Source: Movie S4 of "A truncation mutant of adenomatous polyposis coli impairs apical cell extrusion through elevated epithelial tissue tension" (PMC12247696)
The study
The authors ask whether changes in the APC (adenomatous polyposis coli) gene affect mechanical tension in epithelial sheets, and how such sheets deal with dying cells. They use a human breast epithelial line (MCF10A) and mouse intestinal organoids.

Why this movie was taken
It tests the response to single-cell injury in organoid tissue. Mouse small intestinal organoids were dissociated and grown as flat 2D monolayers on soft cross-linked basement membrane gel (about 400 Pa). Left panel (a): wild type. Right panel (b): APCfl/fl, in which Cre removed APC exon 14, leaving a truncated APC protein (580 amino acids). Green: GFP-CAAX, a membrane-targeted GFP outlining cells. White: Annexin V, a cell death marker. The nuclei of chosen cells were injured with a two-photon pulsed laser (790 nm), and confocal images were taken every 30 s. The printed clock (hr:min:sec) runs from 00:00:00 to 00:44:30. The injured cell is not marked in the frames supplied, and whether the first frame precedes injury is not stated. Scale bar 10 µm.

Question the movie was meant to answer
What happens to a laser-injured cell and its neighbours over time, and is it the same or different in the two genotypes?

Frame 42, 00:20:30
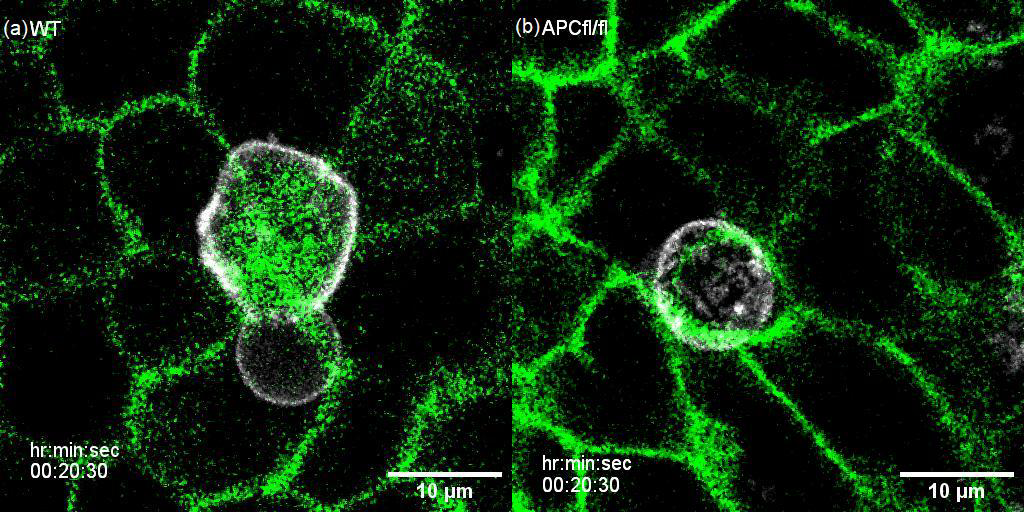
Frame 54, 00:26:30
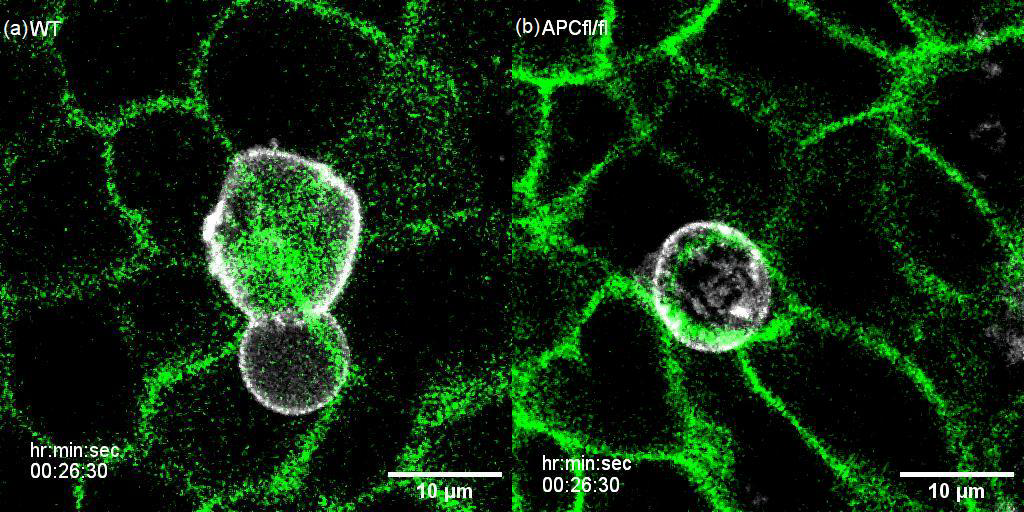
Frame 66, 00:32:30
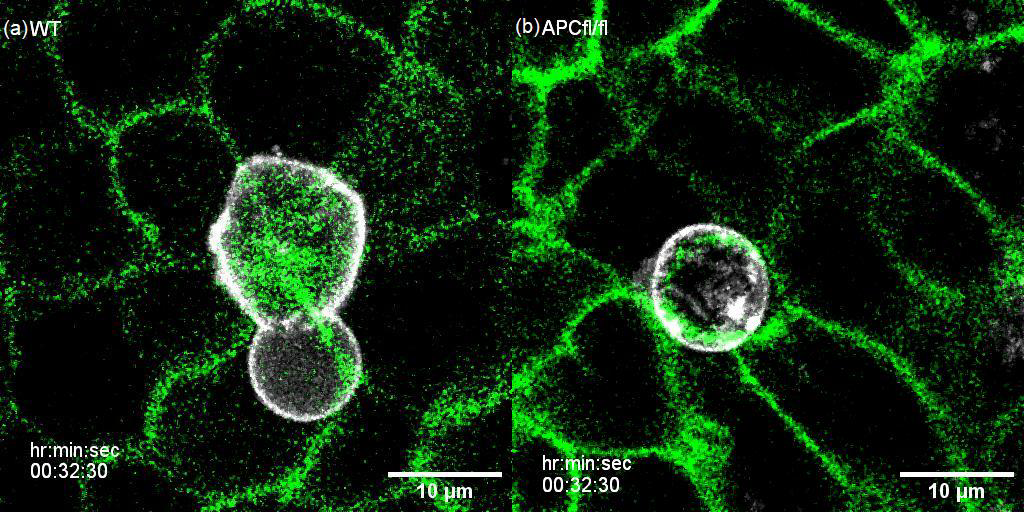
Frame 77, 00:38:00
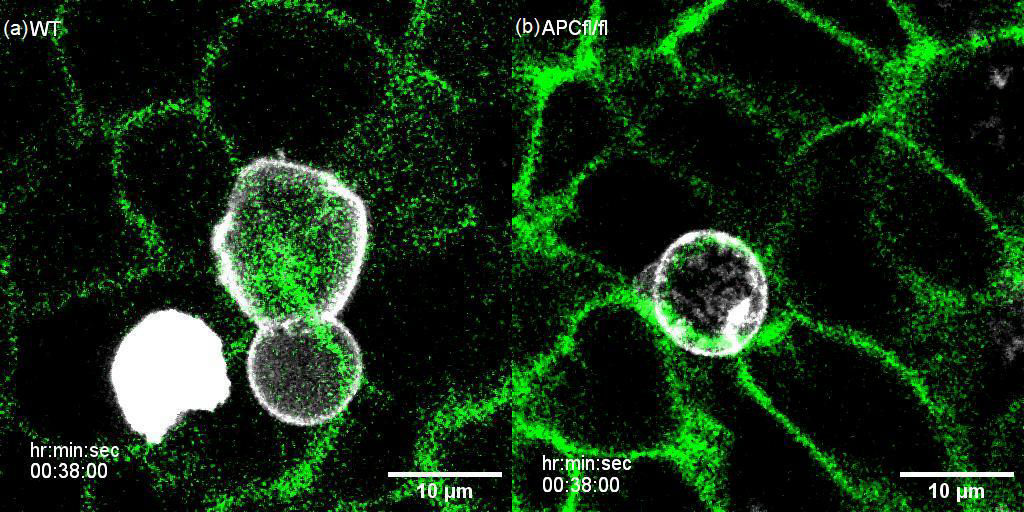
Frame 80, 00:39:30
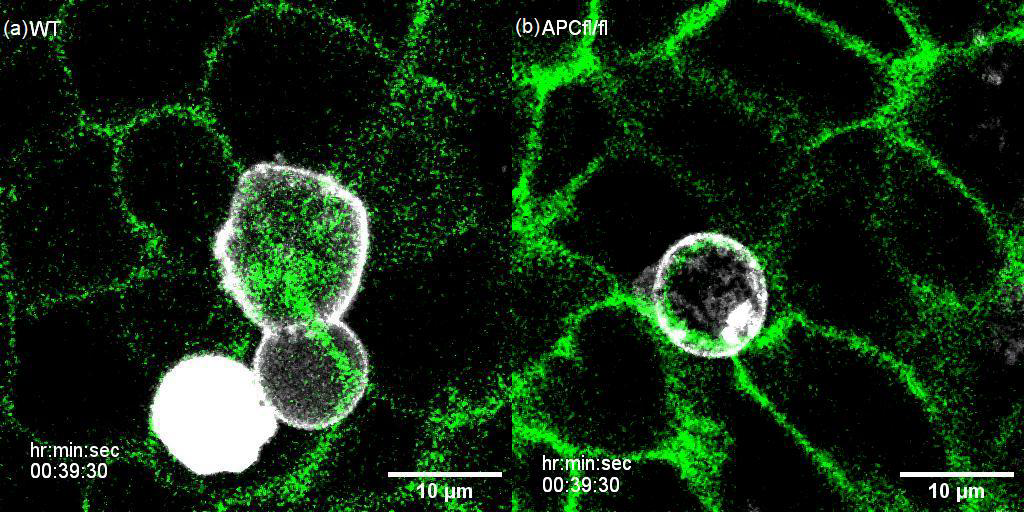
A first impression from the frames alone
A beaded Annexin V line crosses the neck, and the bleb labels minutes later than the body: a possible partition. Seen: Annexin V puncta line the lower edge of the body at about 00:15:00 and persist as a beaded arc across the neck once the bleb is visible. The body ring is bright while the bleb rim is faint, and the bleb takes many minutes to approach it. Known: phosphatidylserine normally diffuses fast enough to spread over several micrometres in tens of seconds to minutes. Inference: a lasting step in labelling suggests a diffusion barrier or septum at the neck, a separately sealed vesicle, or Annexin V that holds the lipid in place. The notes treat body and bleb as openly joined. Overlap of two curved surfaces in one section is the main alternative.

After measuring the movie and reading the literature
Late-born bleb gains death stain by itself
In one dying gut cell, a big, almost unstained bubble appears suddenly and then takes up the death stain about as fast as the cell itself did but some minutes later, with bright spots across its base; this points to a late start and no fast sharing of bound stain, and does not show a wall.

No available file can show whether the neck is open: there is no bleaching, fluid tracer or z-stack through it. What follows concerns one bleb on one wild-type cell.

The cell, injured by laser, is pushed out of its sheet and slowly binds Annexin V. At about 15 min a bubble of membrane, 9-10 um across, appears at its lower edge at nearly full size with a barely labelled rim. The bleb reaches half-maximum 5 to 6.5 min after the body, and its ratio to the body rises from 0.19 to about 0.9; saturation is too rare to make the early step. Bright spots lie across its base. So the first reader's observation is right.

The partition is not needed to explain it. The bleb's rise resembles the body's own, moved later by 12.5 to 14 frames. Label does not advance from the neck: between frames 34 and 69 the neck end was brighter than the pole in 3 of 36 frames. This suits loading from the medium. Bleaching experiments on artificial membranes show that the same dye-labelled protein forms an immobile layer, so it is a poor witness for a lipid barrier. PS exposed later on the bleb would look the same.

Several results go against a simple account. A model with slow sharing fits better than one with none, and only mixing within about 2.5 min is rejected; its fitted birth time also drifts early. After frame 70 the neck end becomes brighter than the pole in 20 of 21 frames, which I cannot explain.

The spots are less special than they seemed. Two already lay on the body edge before the bleb, and when shift is allowed the earlier pattern matches the later one at 0.91 and then about 0.75, against a 95% chance level of 0.71. Match to frames 40-44 is above chance only to about frame 54. They are most simply the old body edge, retained or overlapping in one section. New invaginations at the base, known from living cells, are less likely here.

Dim blebs on bright bodies also occur in one of five panels of Movie S3 (two blebs), and a dim cap lies outside the APCfl/fl ring; their delay and beads were not tested. The source paper pictures this bleb in Figure 4c without comment.

I put late birth with mainly local loading at about 60%, a partial barrier at 12% and a septum at 6%. Bleaching lipid and cytosolic dyes across the neck, with z-stacks, would decide.

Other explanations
1. Optical overlap or retained old body edge as source of the beads: now favoured, about 60% (it can coexist with the best explanation). For: edge and two spots precede the bleb and match after a shift. Against: peak spacing changes from about 39 px to 15-20 px, so it is not simply unchanged.
2. Folds or invaginations newly made at the bleb base, as in PMC13213987: lowered to about 15%. For: intermittent line in the same place. Against: pre-bleb pattern match.
3. Partial barrier at the neck: about 12%. For: fast mixing of bound label rejected. Against: immobile probe gives the same result; slow mixing is preferred by the fit.
4. Complete septum or separately sealed vesicle: about 6%. For: lasting line. Against: gaps early on; not required. Not excluded.
5. Bleb drifted into focus: about 10%. For: full size at first sight, model birth times earlier than seen. Against: outline sharp while intensity climbs for about 15 min.
6. Folded body against smooth bleb: contributes to level, cannot alone take the ratio from 0.19 to about 0.9.
7. PS exposed later on the bleb: gives the same delay; not separable.
8. Saturation or green leak: rejected for the early step and beads.

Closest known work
Nearest: PMC6957514 (opened): Alexa-647 Annexin V lattice on supported PS bilayers shows no recovery after bleaching and lowers lipid diffusion from 2.6 to 0.4 um2/s. Same: probe and membrane binding. Differs: artificial membrane, no bleb.
PMC13213987 (opened): intermittent membrane signal at bleb bases, invaginations by CLEM. Same: broken line at the base. Differs: living cells, appears with expansion; here spots were already on the edge.
PMC13083957 (opened): abstract only matched; calcium and proteins compartmentalised in blebs.
PMC2653547 (opened): no bleb passage.
PMC12247696 (source): bleb pictured, not discussed.
Left as new: the time course of label on one late-born bleb of one extruded organoid cell.

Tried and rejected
Saturation as cause of the early step. Green leak as cause of the beads. Beads arising with the bleb: suggested by fixed-position correlations, withdrawn after the free-shift test with a chance level. Bead pattern persisting to frame 90: withdrawn; 0.38 at 80-84 is below chance level. Exchange fit as proof of no sharing: it prefers slow sharing. GFP search for an unlabelled bleb before frame 31: bleb and control discs both near zero, uninformative. Lumen haze as a seal test: not separable from out-of-focus rim. Last literature search refused by the budget.

